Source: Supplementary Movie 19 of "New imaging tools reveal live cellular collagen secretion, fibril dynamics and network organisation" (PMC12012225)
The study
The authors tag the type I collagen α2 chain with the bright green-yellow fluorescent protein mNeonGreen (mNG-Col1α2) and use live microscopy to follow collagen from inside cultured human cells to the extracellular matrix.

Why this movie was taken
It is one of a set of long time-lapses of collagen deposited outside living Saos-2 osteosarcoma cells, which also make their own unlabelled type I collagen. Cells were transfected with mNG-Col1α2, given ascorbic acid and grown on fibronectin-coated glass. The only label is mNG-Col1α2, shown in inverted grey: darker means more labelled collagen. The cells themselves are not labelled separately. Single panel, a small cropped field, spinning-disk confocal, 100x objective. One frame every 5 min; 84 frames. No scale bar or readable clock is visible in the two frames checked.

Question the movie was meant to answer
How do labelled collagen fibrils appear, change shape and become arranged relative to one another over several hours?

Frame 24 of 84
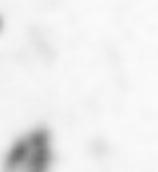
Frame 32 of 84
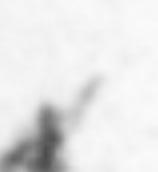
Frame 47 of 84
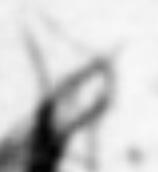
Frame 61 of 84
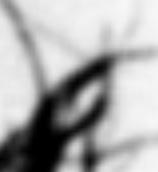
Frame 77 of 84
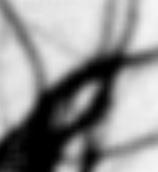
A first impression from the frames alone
An apparent side branch lines up with a fibre already crossing the strand, so the branch may be a fibre passing straight through. Frames show a weak fibre running from the base to the lower strand by frames 46-48, with extra mNG-Col1α2 where they meet. At about frame 53 a new strand leaves the far side of that node, roughly in line with the weak fibre, and reaches the field edge by about frame 57. My notes read this as a branch growing from the node. The alignment suggests instead that one fibre grew out of the base, met the strand, paused or gathered label there, and continued. The far junction looks similar: the outward strand continues the upper limb, and the upright strand roughly continues the segment closing the loop. If this is general, the network is built from crossing, adhering fibres rather than true collagen branches. That is inference.

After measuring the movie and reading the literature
Collagen side branch may be a crossing fibre
In one collagen junction, a strand that seems to sprout from the side of another begins just after a faint fibre appears on the opposite side, so it may have begun as one fibre crossing over, as the same paper shows elsewhere, but continuity through the junction could not be seen.

Cultured bone-tumour cells lay down labelled collagen that forms a loop and then a small network. At its lower node a strand leaves the side of another. Is it a branch, or a fibre passing across? The decisive test, resolving a continuous fibre through the node, cannot be made here, and this is one node.

The observation holds, with earlier timing. A weak fibre appears between base and strand at frame 44. The opposite side stays empty until frame 48, when a stub appears and lengthens, leaving the field at frame 57. Order and growth rate, about 0.07 um per minute by my scale estimate, suit one tip growing through. But the near fibre's direction is not settled: its brightness falls away from the base at frame 45 and rises away from it at 46-47. The arms are only roughly in line, about 25 degrees off early and mostly 20-45 later; chance gives 25 or less about a quarter of the time.

Two parts of the reader's account fail. No pause is needed, and before frame 54 the node is no darker than overlap predicts, although true maxima are detectable in Movie 16.

Label balance is mixed. The far arm starts at 0.45-0.85 of the near arm, as a continuation would, then exceeds it about twofold (2.24; 1.76 corrected). That counts against a single unchanged through-fibre. Yet with all blur credited to the near arm, the excess is 1.45 beside the node and gone farther out (0.91). One clean crossing in Movie 16 has near-equal arms at frames 33 and 47 but a twofold difference at 44, so a twofold imbalance can also occur, at least briefly, at a real crossing.

Other movies show both routes. By eye, three events in Movies 15 and 16 are tips crossing a strand; one in Movie 15 joins a fibril, runs along it and leaves, making a Y. The far corner of the loop cannot be traced. The rule that all apparent branches are crossings is not supported.

I put crossing as the first event at about 60%, collagen turning off the strand at about 25%, a true branch at about 10%. Continuity and mechanism are untested.

The source paper already reports crossing fibrils, brighter nodes and separating bundles, draws no forked fibril, and prints these frames in Fig. 9C while discussing only the loop. This is one further, less clear case of a reported behaviour.

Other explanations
1. Collagen running along the vertical strand turned out at the node (peel-off of a bundle). For: the Movie 15 f78-84 event; the late far/near excess. Against: the far stub is at first fainter than the near arm and starts just after it. About 25%.
2. True side branch, or new fibril nucleated on the strand. For: nothing specific; not excluded at this resolution. Against: timing and position opposite the near fibre. About 10%.
3. Separate growths, for example the near fibre growing from node to base (f46-47 gradient), or both arms following an unlabelled path; the paper itself offers a faint unresolved fibril for its crossings (Fig. 8 legend). About 5% as a distinct event; a hidden path is otherwise compatible with crossing and untestable.
4. Artefact. Frame shifts of a few px occur; strand-referenced measurements remove them. Saturation affects the base and the late node, not the arms at f44-56. Not supported.
FAR JUNCTION: the reader's second example is ambiguous. A faint outward stub at f40-53 swings to horizontal by f57-60 and two upright strands are added. Tips cannot be followed through the dark corner, so it neither supports nor refutes crossing.

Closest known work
PMC12012225 (source, opened) is the nearest: the same behaviour is reported as fibril crossover with node maxima. Left as new: only this uncommented node and its label balance, one case.
PMC12595305 (opened at keyword passages): tagged type I collagen in fibroblasts, nucleation versus growth; no passage on crossings or branches was returned.
PMC6759523, PMC6080847 and PMC2887488: search openings only, not opened; none of the openings mentions branch versus crossing.
Silverman et al., cited by the source for one short collagen branch, was not found or read.

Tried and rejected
Pause at the node: not needed. Label gathered at the node before f54: overlap suffices, while true maxima are detected in Movie 16. A single unchanged through-fibre for the whole period: weakened by the late excess, itself not secure. Strand above/below comparison: reported as against, but limited by the frame edge and node blur. Registration alone left residual node shifts. Generalising to "no true branches": rejected; one node here, and 1 non-crossing route to a Y in Movie 15. Literature searches on branching returned nothing relevant. Angles over many nodes, depth and EM: not run.

